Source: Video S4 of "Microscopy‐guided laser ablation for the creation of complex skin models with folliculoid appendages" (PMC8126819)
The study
The authors build organotypic human skin models from rat-tail collagen I hydrogel containing human dermal fibroblasts. Aggregates of human dermal papilla cells enclosed by keratinocytes are placed between the collagen layers. A pulsed 355 nm laser coupled to an inverted microscope is used to remove gel in chosen areas.

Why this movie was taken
It accompanies the ablation step, done after 5 days of culture and before keratinocytes are seeded on top. The construct lies upside down on a glass slide in medium. The protocol sets a 150 µm diameter area, scanned plane by plane (30 µm of depth per step) from the gel surface towards an aggregate. Aggregates average about 258 µm across. The view is a single greyscale light-microscopy panel with no fluorescent marker; black side bars are only padding. No clock or scale bar is visible in the two frames checked; frame interval is not stated. It is unsure whether the movie shows live ablation or a focus scan through the gel, and whether the aggregate here contains keratinocytes.

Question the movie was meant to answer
What is seen at different depths of the gel in the ablated region, and how is that region positioned relative to the aggregate?

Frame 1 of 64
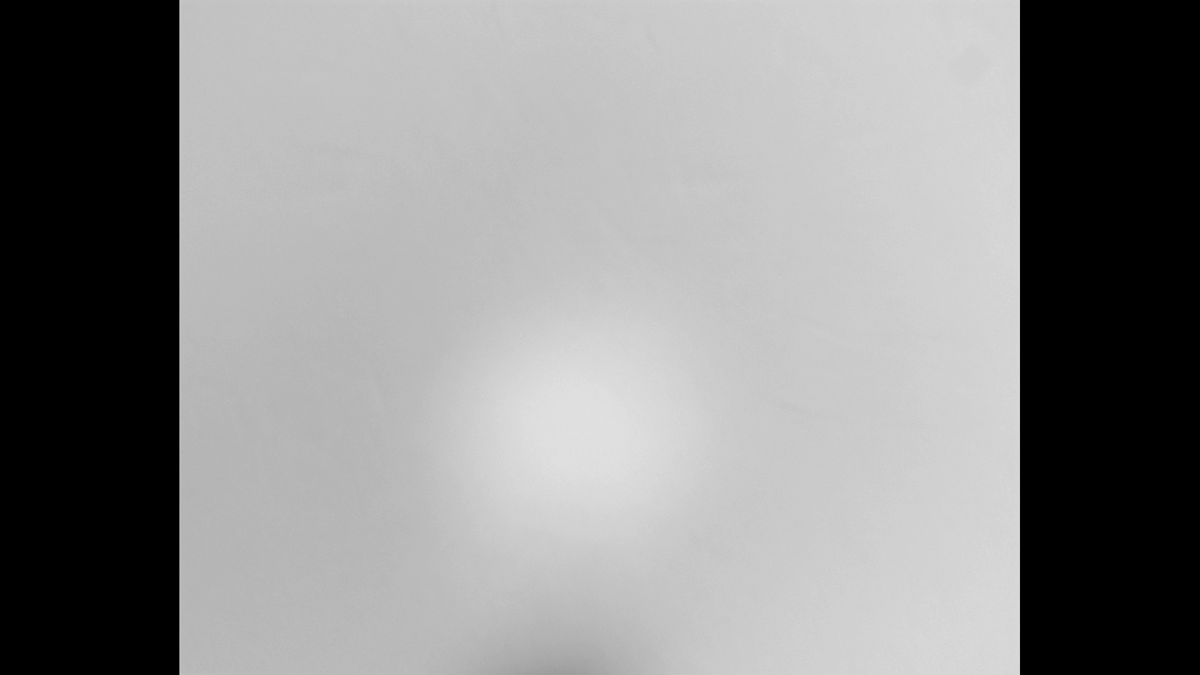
This skin model rebuilds the dermis around a hair-follicle-like unit: dermal fibroblasts spread through a collagen I gel, gripping and remodelling its fibrils, while an aggregate of dermal papilla cells, probably wrapped in keratinocytes, lies buried between the layers. In skin, the papilla signals to the overlying epithelium to direct follicle growth. Here intact collagen separates the aggregate from the surface where keratinocytes will later be seeded, so the laser is meant to open a channel that lets the two populations meet. The movie probes how far down that channel goes and whether it lines up with the aggregate.

At this moment the focal plane holds no resolvable cells. Faint elongated streaks are probably fibroblasts or collagen bundles lying above or below it. The diffuse bright disc fits a column where collagen has been removed and less light is scattered, but a rounded, dense aggregate out of focus could also concentrate light like a lens, so one frame cannot settle which it is. A separate dark shadow, cut off by the field edge beside the disc, may be a thick, light-blocking cell mass such as an aggregate, still far from focus. Whether ablation has already happened cannot be told yet.

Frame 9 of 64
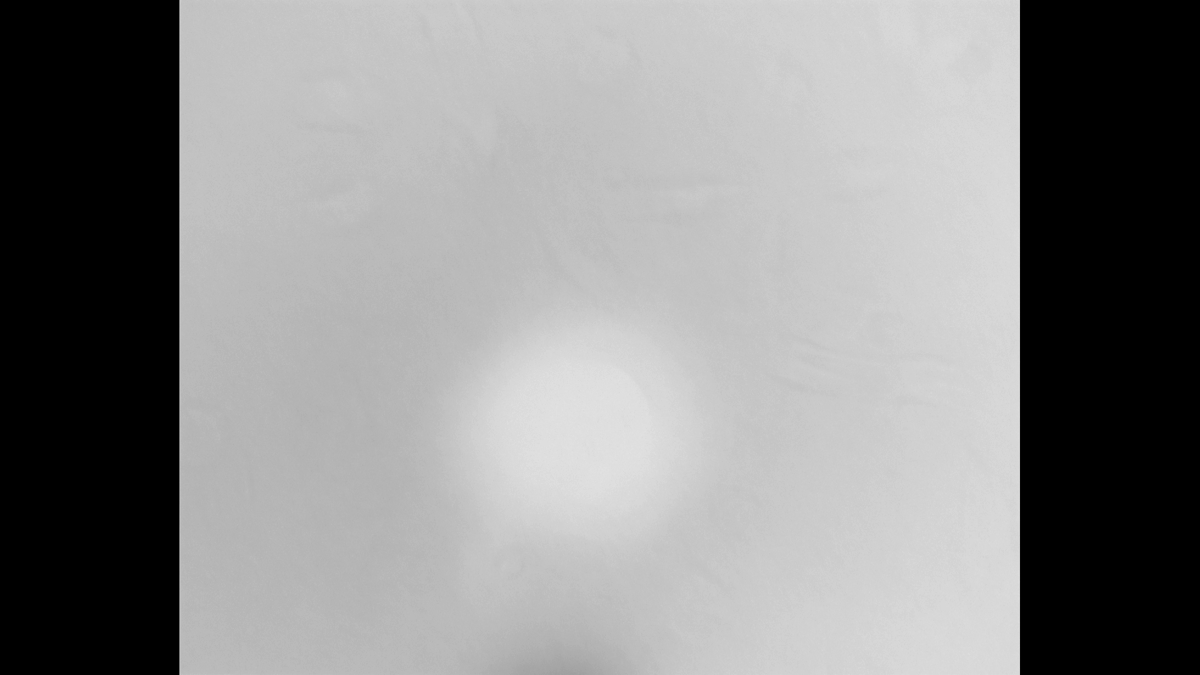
The gel and its cells hold still through frame 7, and the faint streaks begin to sharpen at 8. The clear change at frame 9 is best read as the focus moving closer to a fibroblast-bearing layer, because the streaks sharpen across the whole field at once, far beyond where a laser spot would act. Elongated, variously oriented features emerge in the surrounding matrix. They are probably spread dermal fibroblasts and the collagen they have pulled into line, since fibroblasts in collagen gels are known to become spindle-shaped and align fibrils by traction.

The bright disc stays in place but becomes more compact, with a better-defined edge, so the structure behind it also lies nearer this plane. No streaks can be made out inside it, which fits matrix and cells having been removed there, though the brightness could hide them and lensing by a rounded aggregate remains possible. The dark mass tightens slightly but is still blurred and cut off by the field edge. Nothing yet shows collagen being removed live.

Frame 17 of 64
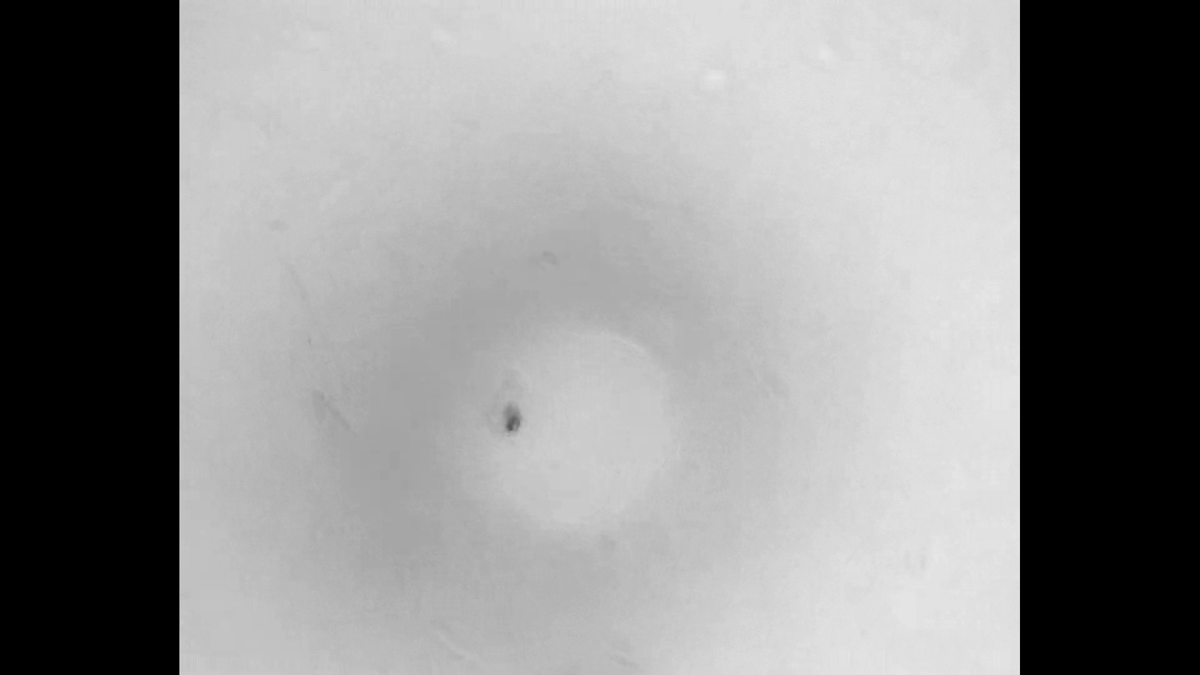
The optical section now passes through the cut itself: a gap in the collagen comes into focus, then the focus moves past its rim to another depth. By frame 12 the bright disc gains a sharp, nearly circular edge with no streaks inside, while a different set of probable fibroblasts appears in the intact gel around it. This favours a laser-cut opening over lensing by an aggregate, since no cell texture fills it.

At frame 15, in one step with the rest of the gel, the rim softens and a compact dark body resolves inside the opening, near one wall. A faint round outline already lay close to that spot in frames 12–14, so the body was probably out of focus then rather than newly formed, and it stays put through 17. It may be ablation debris, a damaged cell, a gel remnant or a trapped gas bubble.

A broad shadow now surrounds the opening, displaced toward the side where the body lies. It could be the wider aggregate lying out of focus, or scattering by the channel walls, though walls alone should shade it evenly. The edge mass fades, weakening my earlier suggestion that it was the aggregate.

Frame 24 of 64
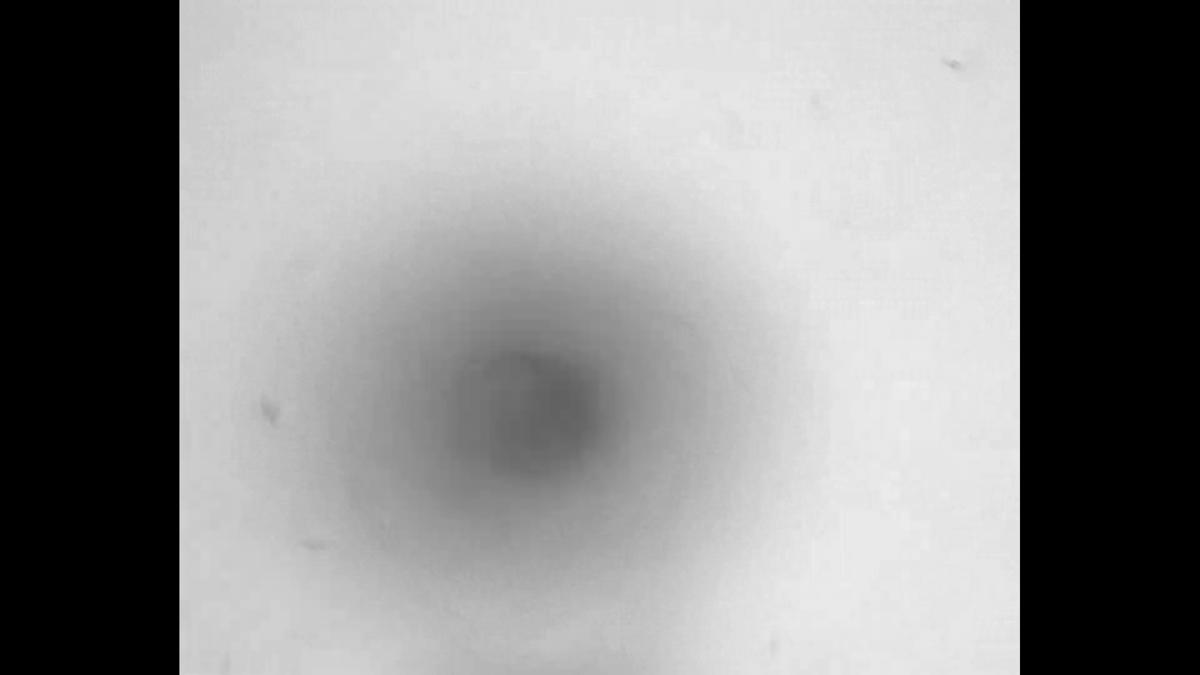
The focus moves past the cut and appears to approach the cell aggregate beneath it. The opening fades from frame 19 and is lost by frame 24, while the broad shadow tightens and darkens onto one round body, as a dense, light-scattering cell mass would when nearing focus. This favours the aggregate over channel walls as the shadow's source. Probable fibroblasts swap in and out across the whole gel, so a focus scan fits better than live ablation.

A round outline about a third of the opening's width at frame 19 keeps roughly that size to 22, then gives way to a disc about three fifths as wide by frame 24. Successive sections through a dome could widen like this, so the outline may mark the aggregate's tip, perhaps laser-damaged. The compact body I called debris, a damaged cell, a gel remnant or a bubble sat close to this spot and may belong to it. The channel's floor, or debris overlying the darkening shadow, is not excluded.

The disc lies off-centre, reaching the opening's wall on one side and stopping well short of it on the other, so the aggregate's shadow and the channel are not coaxial.

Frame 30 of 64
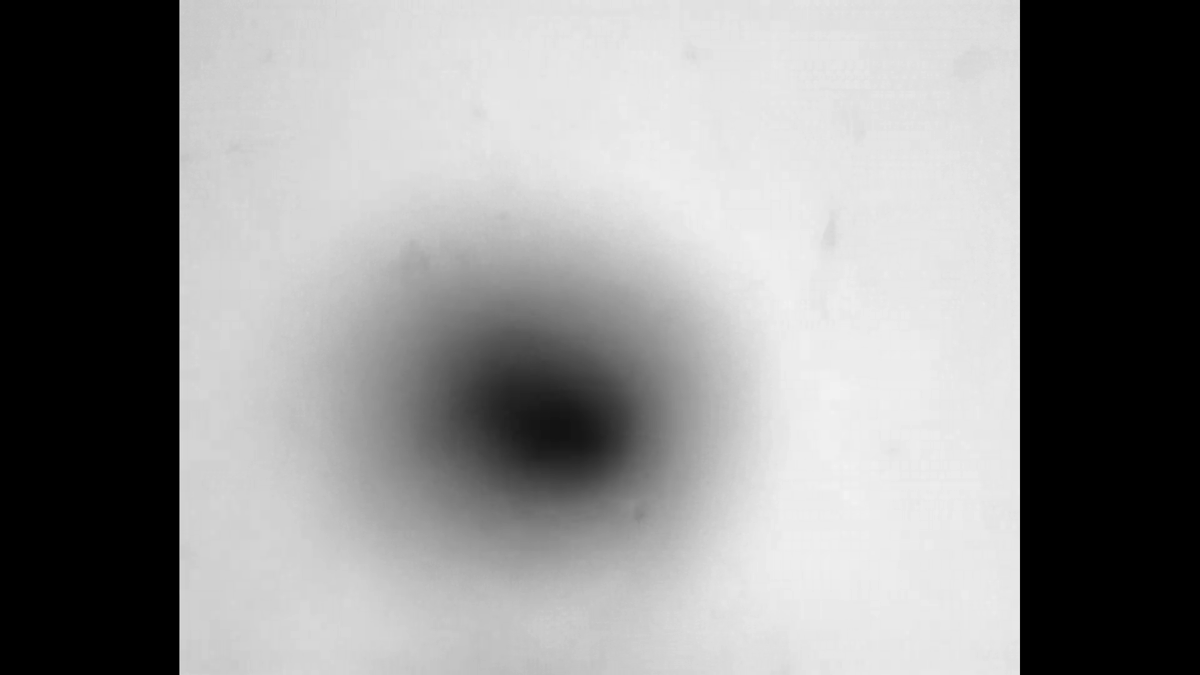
The focus leaves the cut and moves deeper, with the aggregate still ahead. Between frames 24 and 25 the round disc darkens abruptly and then loses its crisp outline, but its edge keeps moving outward on one side as it merges with the shadow's core. Sections through the aggregate's dome would widen this way, but so would the core of a blurred, opaque body as focus nears it. The disc may therefore be the aggregate's cap or simply its shadow seen past the channel's floor.

Meanwhile the broad shadow contracts and its core becomes nearly black and oval by frame 30, as expected while focus approaches a thick, light-scattering mass of packed cells. No cell texture or sharp border resolves, so the aggregate's widest part is not yet in focus.

Probable fibroblasts keep replacing one another, including a spindle-shaped one beside the shadow. Small features also sharpen within the shadow's margin, suggesting that gel with cells persists around or above the aggregate's flanks. Whether gel also remains between the channel's floor and the aggregate cannot be measured here.

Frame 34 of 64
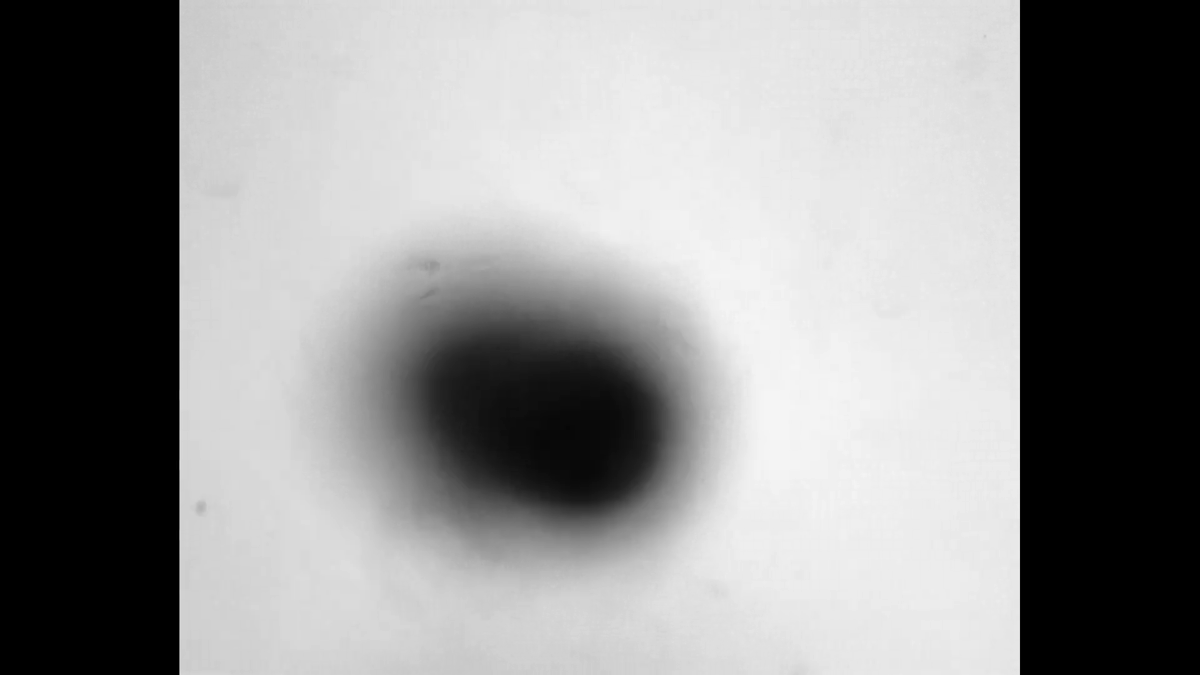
The aggregate is coming close to focus as a thick, compact mass of cells, and its true shape starts to show. Its opaque core enlarges while the surrounding halo tightens, as expected when a body dense enough to block transmitted light nears the focal plane. The core widens in two jumps, at frames 31 and 34, and holds still between them. Nearby gel features change at the same two jumps, so the focus is stepping; the aggregate is not growing or being cut.

The core is lopsided rather than spherical: one end has a firmer, rounded edge while the opposite side stays blurred. That end probably lies nearer this plane, or the cells compacted unevenly; a patchy keratinocyte coat is only a guess.

Small features, probably fibroblasts, resolve over the halo, and by frame 34 two slender ones replace an angular one. Cell-bearing gel therefore seems to persist beside the aggregate at this depth. No cut edge is visible, so contact between channel and aggregate remains unproven.

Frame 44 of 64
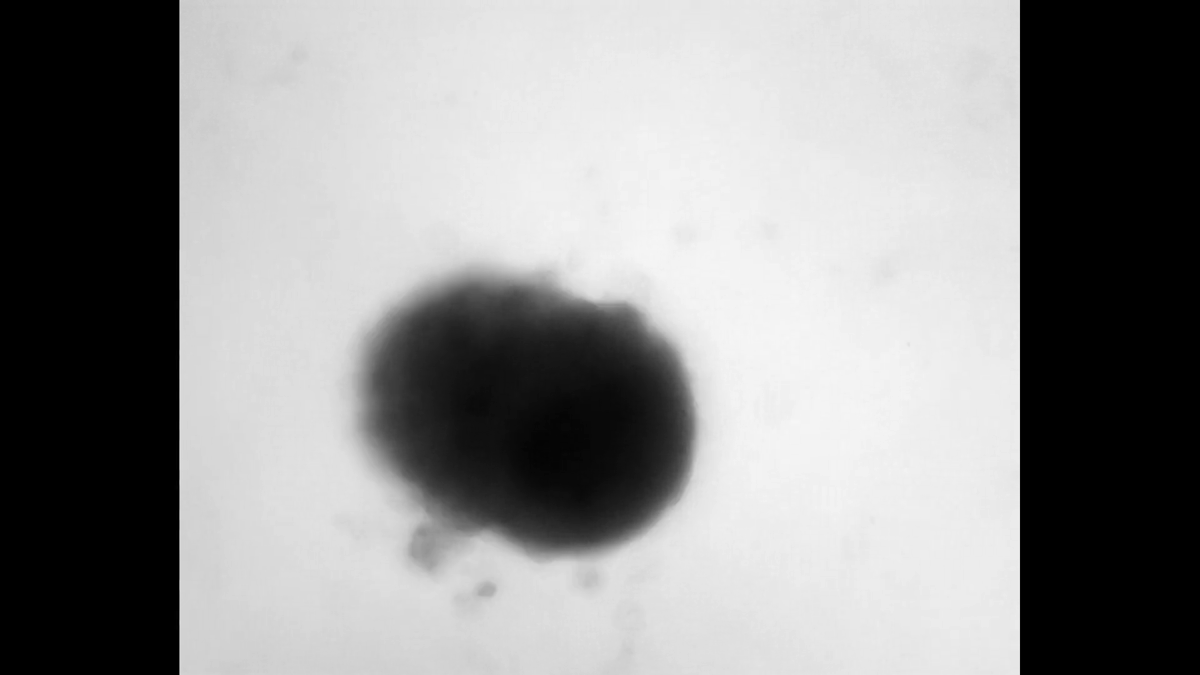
The focus reaches the aggregate's widest part, showing a compact but irregular cell mass in which packed cells still block nearly all the light. Its firmer end sharpens first; the opposite side only begins to resolve at frame 44, which supports my suggestion that the two ends lie at different depths. Shallow indentations on opposite sides persist in focus, so the lopsidedness is also real shape: perhaps two merging clumps, or uneven compaction.

The opening seen earlier falls wholly within this outline but off its centre. It lies over the darker, firmer end and covers about half the aggregate's area. Two dark specks resolve against the aggregate between about 37 and 43 and blur at 44, so they lie on or just above its near side. One is within the opening's footprint, the other at its rim; laser marks, debris and dense cells are all possible.

A small grainy cluster touches the margin and rounded bodies lie nearby, probably loosely attached or shed cells, their type unknown. The slender probable fibroblast is sharpest around frame 36, then fades, so some cell-bearing gel overlies the aggregate's edge. The opaque silhouette hides the upper surface, leaving contact with the channel unproven.

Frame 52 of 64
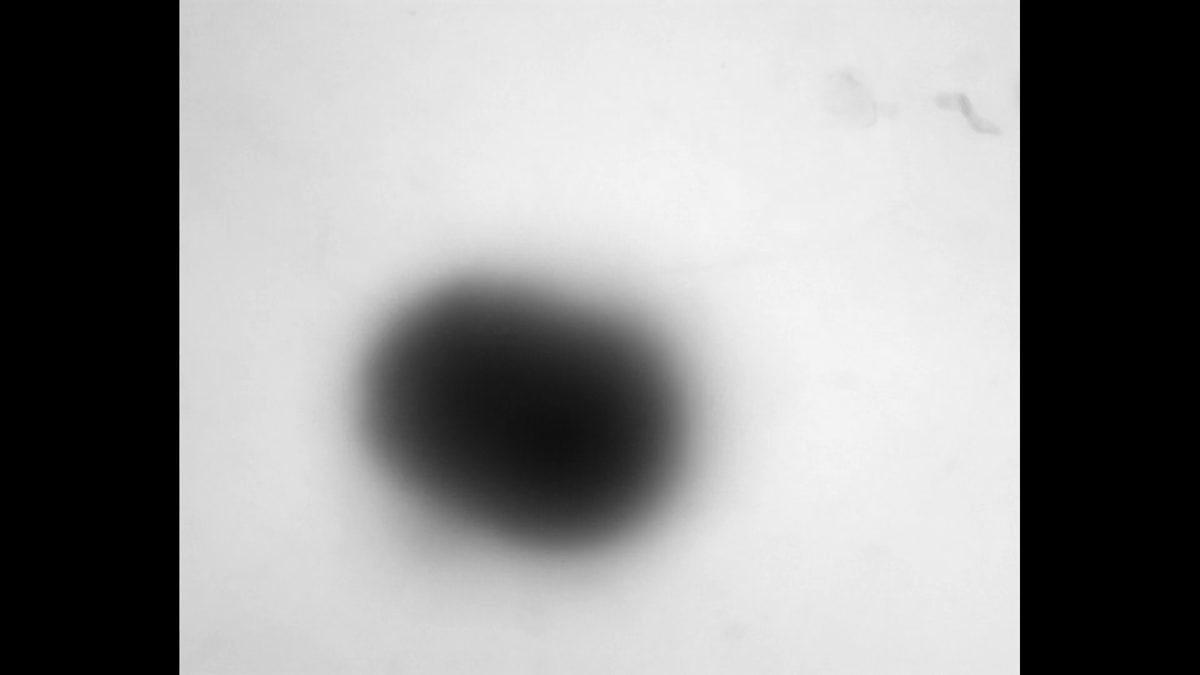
The focus crosses the aggregate's two ends in turn, then leaves it for the gel on its far side. The firmer end is sharp at frames 44–45 and softens from 46, while the opposite end is crispest around 46–49, so that end's widest part lies deeper. The mass is therefore tilted or two-lobed, perhaps from clumps that have not fully rounded up together. The deeper end's scalloped margin suggests rounded cells bulging at the surface, though their type cannot be told.

Both ends blur by frame 51, and a larger step at 52 leaves only a shadow. A kinked, slender body, probably a fibroblast, now sharpens away from the aggregate, and a faint long strand may be a cell process or collagen. This fits the aggregate lying between collagen layers. No second opening appears here, so nothing suggests the cut passed through the aggregate.

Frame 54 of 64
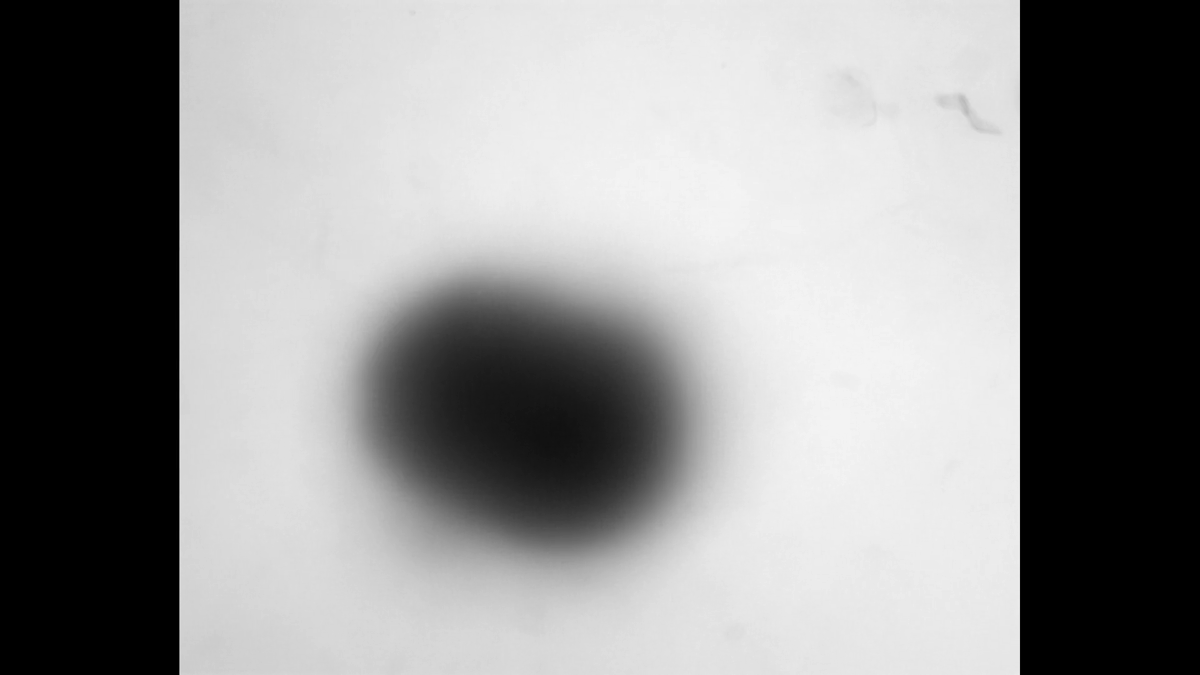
The cells and matrix do not visibly change here; the focus creeps a little further into the gel beyond the aggregate at frame 53 and barely moves at 54. The aggregate's margin softens only slightly over the two steps. The faint long strand persists through 54 with almost the same contrast and in the same place, so it is neither retracting nor being cut. Because it is in focus together with the kinked body, both probably lie in one thin layer on the aggregate's far side; the strand could be a cell process or a collagen bundle.

The kinked body becomes sharper at 53 and stays so at 54, which fits a slender object near its best focus. A broader, rounded body with a thin curved edge lies beside it and may be another cell, spread or rounded. I still favour a fibroblast for the kinked body, but with no nucleus or fine processes resolved, a fibre or debris is also possible. The surrounding gel shows very few cells in focus, so fibroblasts are probably sparse at this depth, and no laser-cut edge appears.

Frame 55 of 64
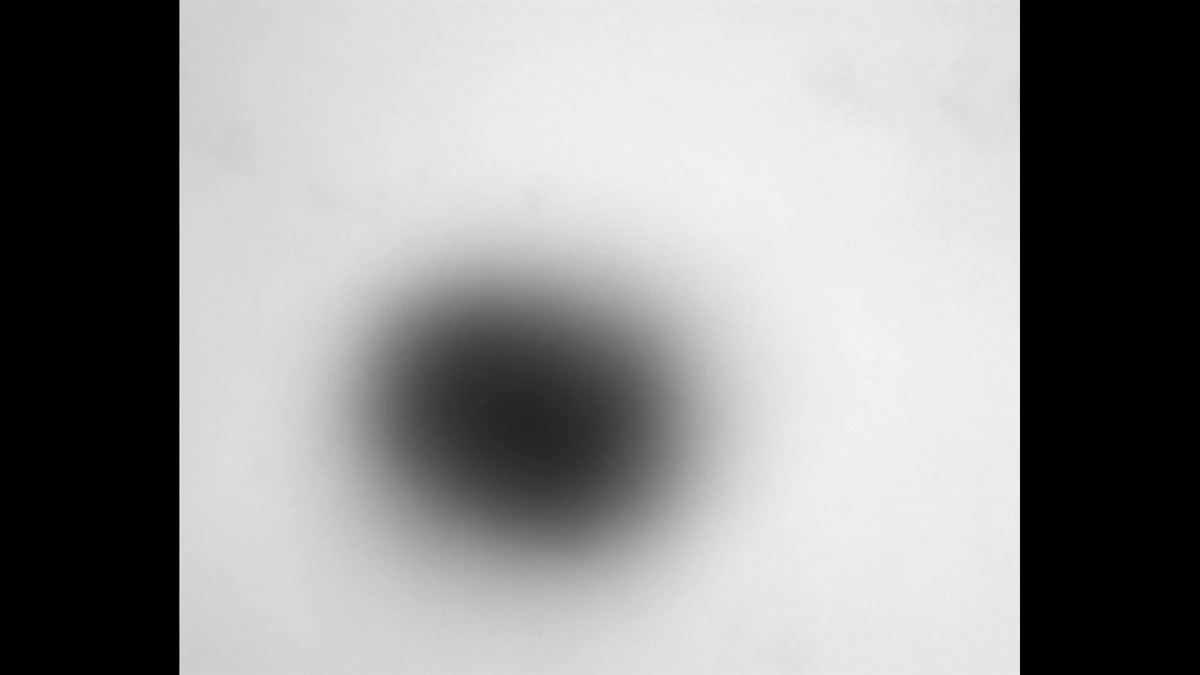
The focus takes a larger step away from the aggregate, into gel where no cell is sharp. The aggregate's margin spreads outward and its core lightens, while the two-lobed outline smooths into a rounder shadow. Light passing around a compact mass would fill its shadow this way with distance, so the cells need not have loosened, rounded up or died. The kinked body, the rounded body beside it and the faint long strand all dissolve in the same single step, so defocus explains the loss better than movement or laser cutting.

These objects therefore lie at similar depth in a thin layer beyond the aggregate. They could be cells flattened along a boundary between collagen layers, but that is a guess, and debris remains possible. A few new faint smudges elsewhere are probably cells or matrix at another depth, too blurred to identify. No bright disc or cut rim appears, which again gives no sign that the channel continues past the aggregate.

